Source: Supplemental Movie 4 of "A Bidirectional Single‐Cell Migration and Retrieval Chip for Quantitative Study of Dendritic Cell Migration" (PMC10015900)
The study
The authors built a microfluidic chip that holds single cells in a row of traps, with narrow channels on both sides, and used it to measure how human dendritic cells migrate in response to different chemoattractants and inhibitors.

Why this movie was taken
It is part of a comparison of several candidate chemoattractants. The cells are mature dendritic cells derived from human blood monocytes, stained with CellTracker Red (red, marks the cells) and overlaid on transmitted light. The horizontal central channel (20 µm high) contains V-shaped hook traps. Collagen-coated migration channels (about 160 µm long, 5 µm wide, 4 µm high) run from it up to a reservoir labelled 100 nM C5a and down to one labelled Medium. C5a was added just before recording, so its gradient forms during the early part of the movie. Images every 5 min for 12 h, 10× objective; clock in minutes at lower right; no scale bar.

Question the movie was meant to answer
What do the trapped cells do over 12 h with C5a on one side and plain medium on the other, and does their movement have a preferred direction?

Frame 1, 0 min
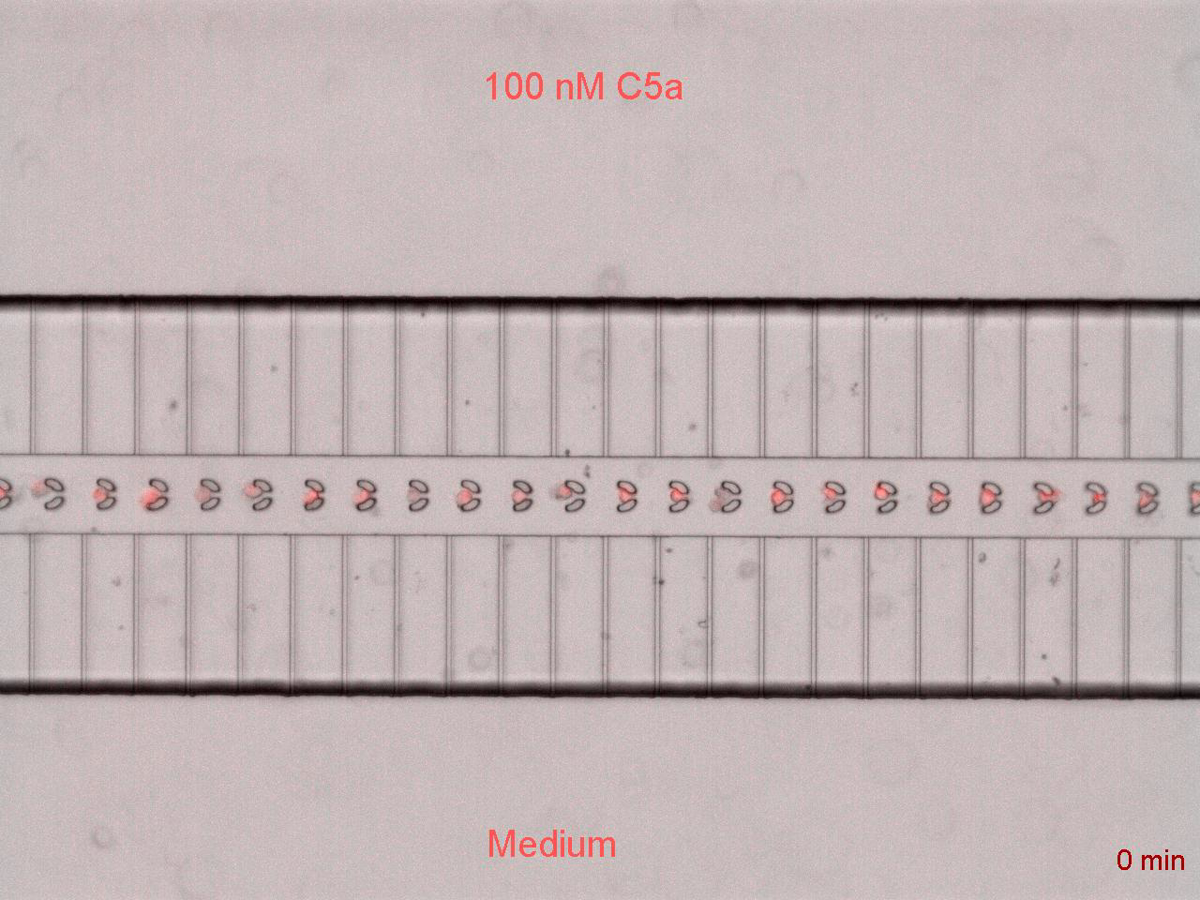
Mature monocyte-derived dendritic cells are parked midway between a C5a source and plain medium, and none has begun migrating. Almost every hook holds CellTracker-labelled material, mostly one compact, roughly rounded cell against its open side. A few cells sit off-centre or reach into the gap between the arms, probably pressed there during loading. Brightness varies widely, which reports dye content rather than activation, so faint cells may be harder to follow. The migration channels on both sides contain no labelled cells, giving an unbiased start.

C5a, a complement fragment, is known to act through C5aR1, a Gi-coupled receptor whose signalling can polarise actin assembly toward the source while myosin II contracts the rear. Maturation generally lowers responsiveness to inflammatory attractants such as C5a and raises CCR7, which guides dendritic cells to lymph nodes, so a strong response is not assured. To leave, a cell must find a channel mouth and squeeze its body and nucleus into a 5 by 4 µm passage.

With C5a just added, the cells probably sense little gradient yet. Entry into both sides would suggest spontaneous exploration; sustained excess toward C5a would support chemotaxis, although faster, undirected movement (chemokinesis) must also be considered.

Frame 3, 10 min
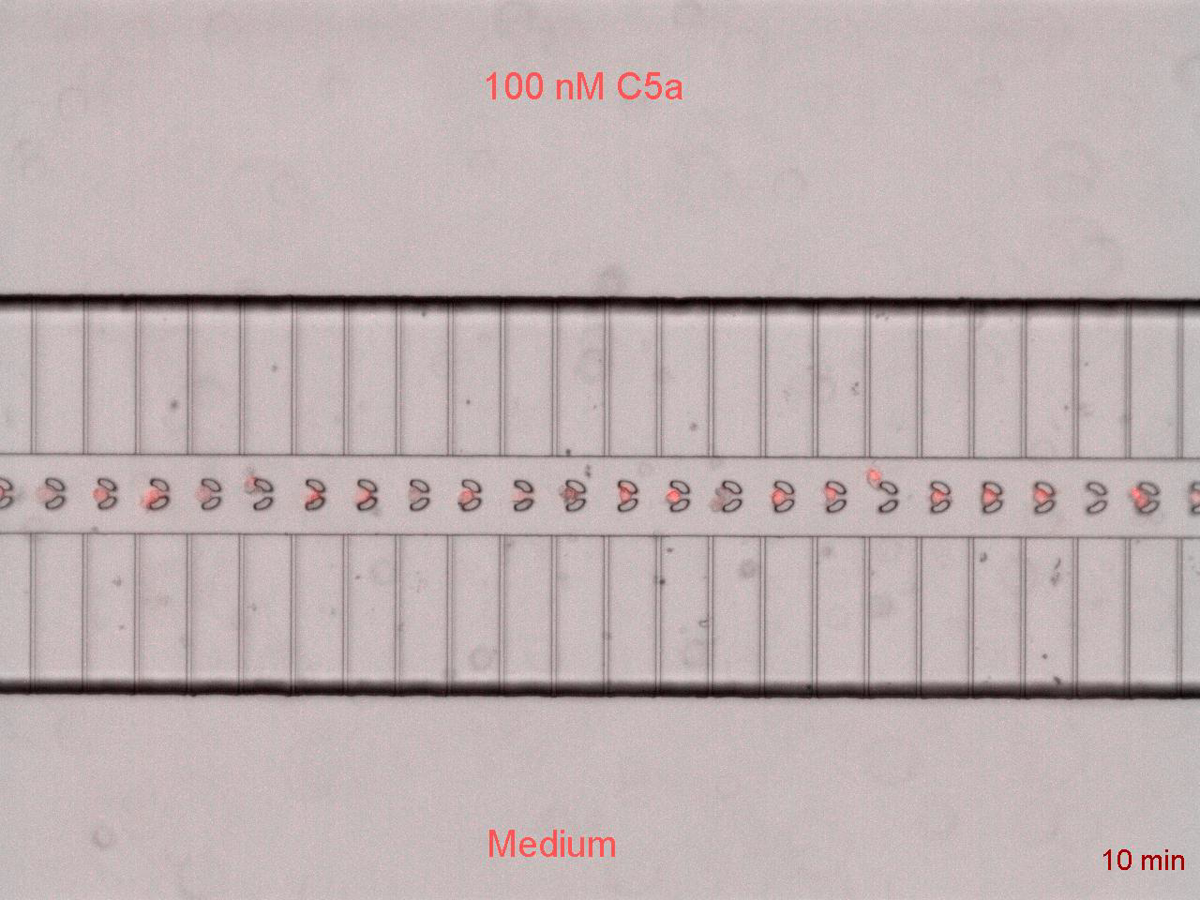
A few dendritic cells are now moving, but none has entered a migration channel. One bright cell has climbed out of its hook over both five-minute steps, toward the C5a side, and now sits near a channel mouth about 15 to 20 µm from its start. A fainter cell in another hook has edged several micrometres out to its arm tip on the same side. This suggests active crawling, probably driven by actin protrusion and myosin contraction. Two cells so early cannot distinguish a C5a response from spontaneous exploration, since the gradient is still forming.

A third cell, initially lodged between the arms of its hook, slipped through the gap and reached the neighbouring hook, which now holds a larger labelled cluster. Its lengthwise path says nothing about C5a preference; residual flow may have pushed it, and a few off-centre cells settling into their hooks fits that. Another cell that reached through its gap has drawn back into a compact shape, showing that it can remodel its cortex without leaving. Most others remain trapped.

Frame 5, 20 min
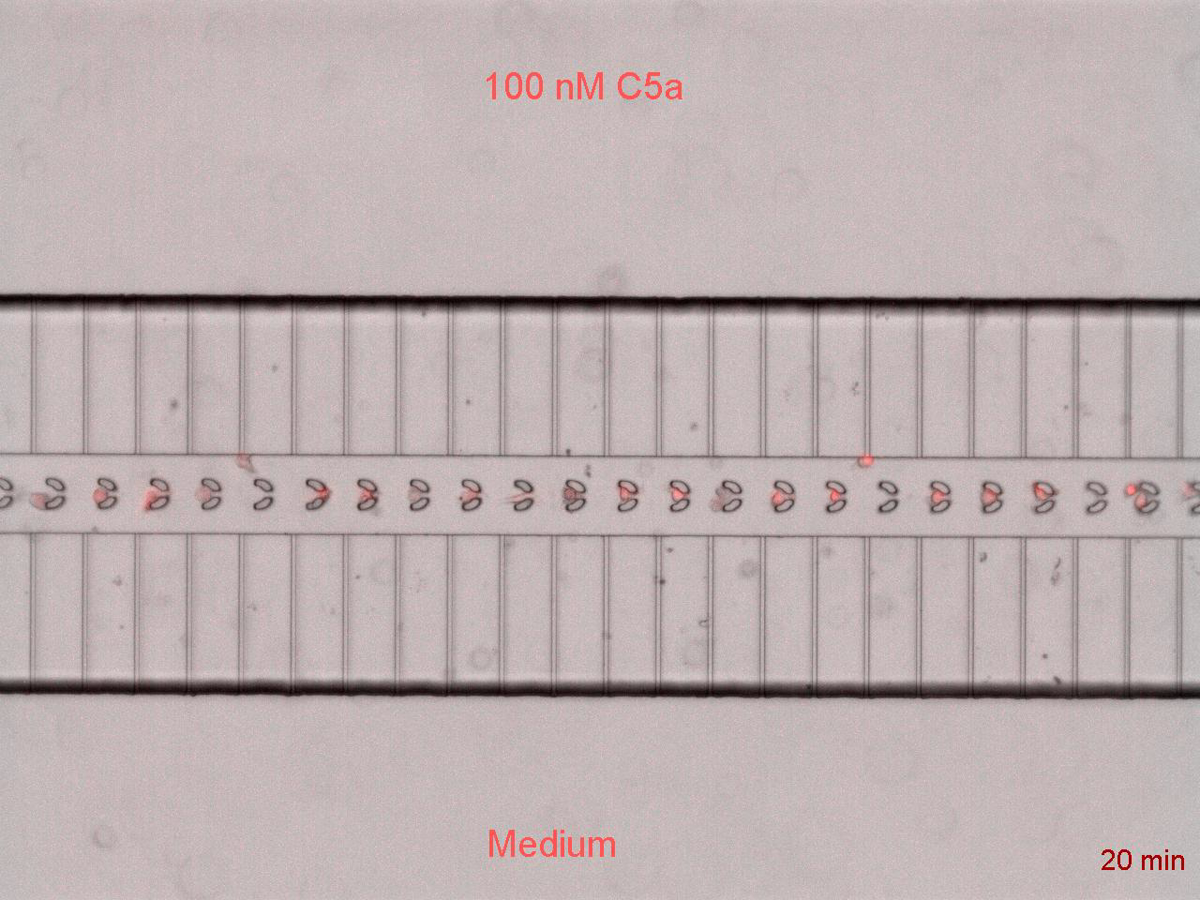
Two dendritic cells have now crossed to the C5a-side wall and sit at channel mouths, while none has reached the medium side. The bright early mover covered most of its remaining distance in the first five minutes, then stayed at the mouth as a compact cell, perhaps still working its front into the narrow passage. A fainter cell left its hook and travelled roughly 25 µm to another mouth, where its narrowed front and trailing tail indicate polarised crawling. Neither body is clearly inside a channel. This is an early lean toward C5a, but two cells cannot separate chemotaxis from chance.

Other cells are active without choosing a side. One has pushed labelled material through the gap of its hook, another has stretched thin, and the bright cell in the double cluster has shifted away from its hook. These movements run both ways along the central channel, so one-way residual flow alone does not explain them; intrinsic motility probably contributes.

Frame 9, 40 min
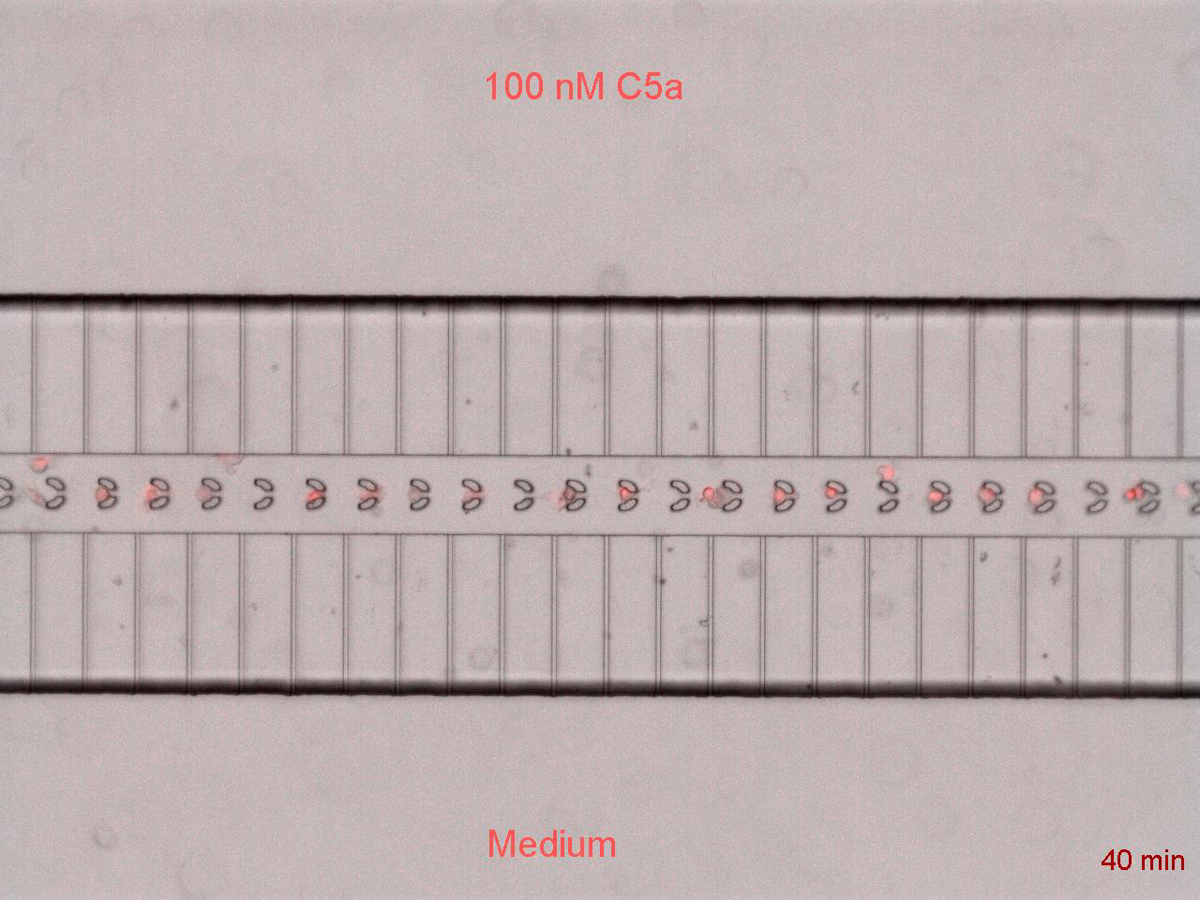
The dendritic cells are exploring channel mouths rather than committing to them: by 40 min no cell body has entered a passage on either side. The bright early mover wavered at its C5a-side mouth for about 10 min, then slid along the wall and drew back toward the hooks, so my suggestion that it was working its front inside now looks wrong. The fainter wall cell did probe: a thin process filled the first 20 to 40 µm of its C5a-side channel at about 25 to 35 min, carrying little dye and showing mainly as a brighter lumen in transmitted light. It then pulled out and the cell flattened sideways along the wall. A third cell, first seen at the wall near the edge of the field, now lies close to another C5a-side mouth.

By simple diffusion, C5a should probably have spread through these short channels by now. The retreats therefore hint at weak guidance, or at difficulty bringing the body and nucleus in behind a front that can enter. No cell has yet visited the medium-side wall.

Two other cells have passed through their hook gaps and joined occupied neighbouring hooks, one covering roughly 30 µm in about five minutes. Residual flow may have helped, since both went the same way, but that cell then shifted around its new neighbour, suggesting active motility or contact.

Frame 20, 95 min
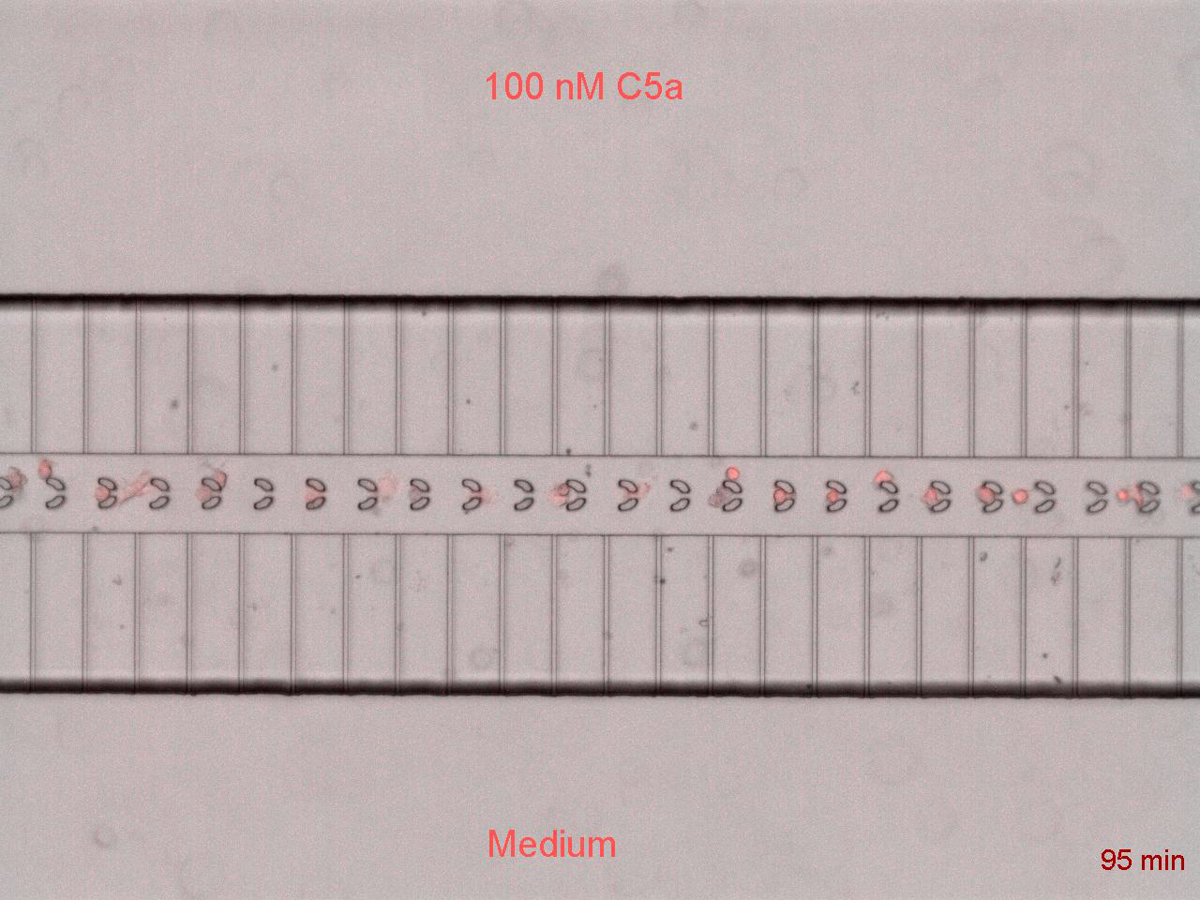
The dendritic cells keep crawling and changing shape, but they sample the C5a side without staying there, and both sets of migration channels are empty at 95 min. The bright cell that had joined an occupied hook left it, reached the C5a-side wall by 60 min, moved back and forth along it for about 30 min, then drew back toward that hook. The earlier wall visitors behaved similarly: the flattened one crept to the next channel, briefly put a short process into its mouth near 75 min, then left the wall and ended against an occupied hook with a thin process extended. The early mover wandered among neighbouring hooks.

Visits therefore still favour C5a, with none evident at the medium wall, but weak or desensitised C5aR1 signalling could explain why they do not persist. A shallow gradient in the wide central channel, a slight cross-flow or difficulty entering the narrow mouths remain alternatives.

Several other cells have spread into broader, dimmer shapes, one stretching between hooks and another emerging through its hook gap. They are probably flattening and adhering, which spreads the dye thinner. CellTracker signal has also fallen by about a third across the central channel, so bleaching or dye loss contributes and fading need not mean death.

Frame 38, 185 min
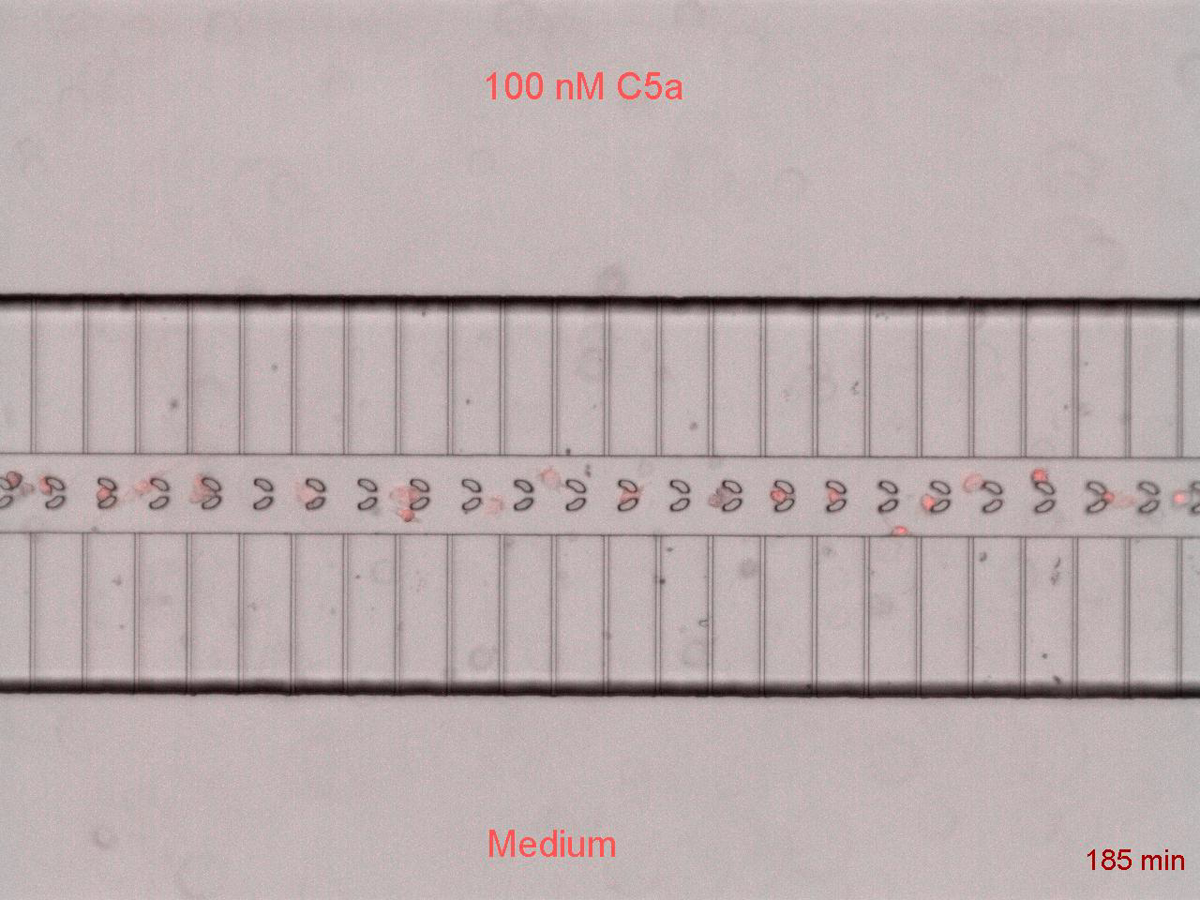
By 185 min the dendritic cells look motile but poorly guided: they crawl along the central channel, change direction and switch hooks, yet no cell body occupies a migration channel on either side. The bright C5a-wall visitor touched that wall again near 105 to 110 min, then walked across the hook row to the medium-side wall by 135 min, a full traverse away from C5a. The lean I noted earlier therefore looks weaker, perhaps chance.

Apparently the same cell turned up about 150 µm along the central channel five minutes later, far faster than its other steps, and a pale rounded cell vanished from a nearby hook around 150 min. A brief lengthwise flow probably carried both. The bright cell then crept a further 120 µm or so, close to the medium-side wall, and joined an occupied hook.

Another cell left a shared hook, reached the next about 55 µm away, kept a long thin process stretched back to its start, and returned after about 145 min. That slow reversal argues for active crawling, with the front re-forming at the opposite end. One more now lies against the medium-side wall.

Low C5aR1 after maturation, receptor desensitisation or a shallow central gradient could explain this. Whether C5a raises speed without steering needs a medium-only control.

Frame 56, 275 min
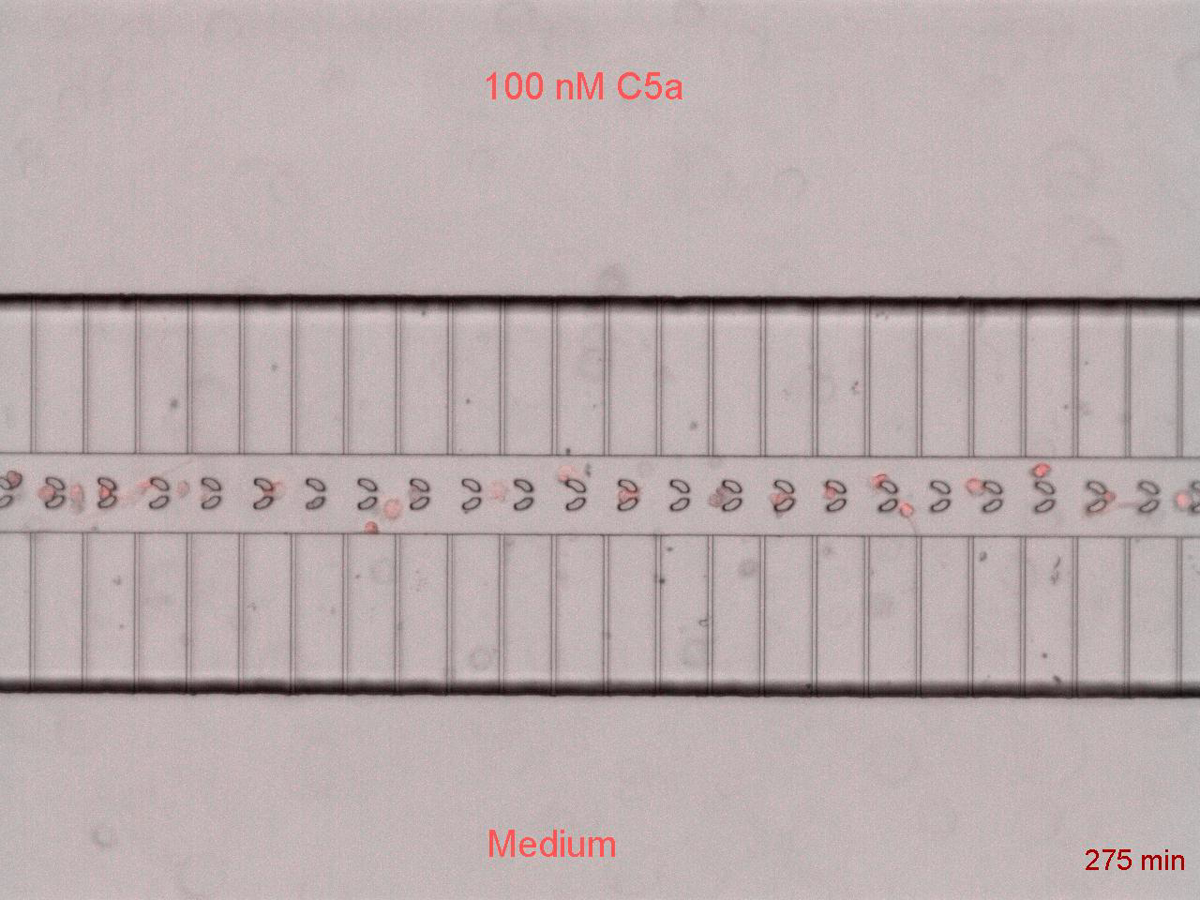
The dendritic cells keep wandering without committing to either side, but one has now probed deep into a medium-side channel. The earlier medium-wall visitor met a hooked cell, after which the two separated: one settled in the next hook while the other settled at a medium-side mouth by about 240 min. From about 245 to 265 min it held a thin process in that passage, reaching roughly 25 µm by CellTracker and up to about 60 µm in transmitted light. It then pulled back inward, trailing a thin tail to the mouth, and by 275 min both sets of channels are empty again. A front can therefore enter without an attractant ahead of it, and still be withdrawn. Contact may redirect these cells, though two meetings prove little.

Wall contacts now fall mainly on the medium side, which further weakens the early C5a lean. One cell left its hook, touched the medium-side wall twice and doubled back between contacts, ending roughly 140 µm along the central channel. A bright cell left a shared hook, reached that wall by 230 min and crept along it, with a paler, rounded cell alongside. Several cells drifted the same lengthwise way, so weak flow cannot be excluded, but the reversals support crawling.

Other cells hold long thin processes between hooks, probably adhesive dendrites or rear tethers that release slowly. Motility persists, while steering by C5a remains undetectable here.

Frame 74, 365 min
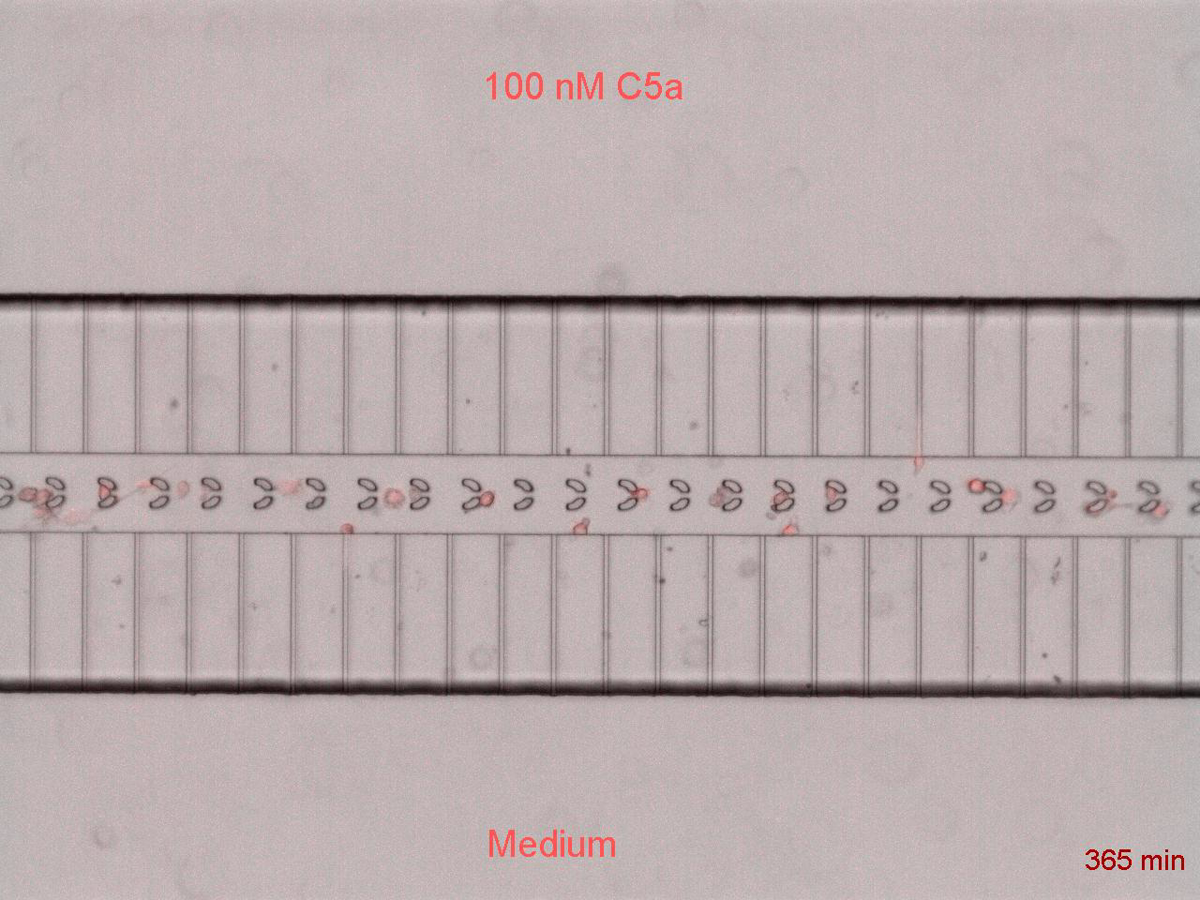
The dendritic cells still change direction readily, and the cell that withdrew its process from a medium-side channel is now probing the C5a side. It touched the medium-side wall again near 290 min, crossed through the hook row and reached the C5a mouth directly opposite by 330 to 335 min. By 365 min its thin CellTracker-filled process extends about 40 µm into that passage, while the body remains at the mouth, so the nucleus has not gone in. One cell testing both sides in turn looks like exploration with an actin-rich front more than steady pursuit of C5a.

A small cell has done the same toward medium: it has sat at a medium-side mouth since about 290 min with a faint process 20 to 50 µm inside, extending and shortening. C5a is therefore not required for a front to enter.

Other cells weigh against common steering. One lingered along the C5a wall until about 320 min, then crossed to the medium wall. Another left a cluster, touched the C5a wall, reached the medium side within about 30 min, and returned, stretched, to the cluster. A third stayed at the C5a wall for about an hour before heading inward. Which bodies follow their processes matters more.

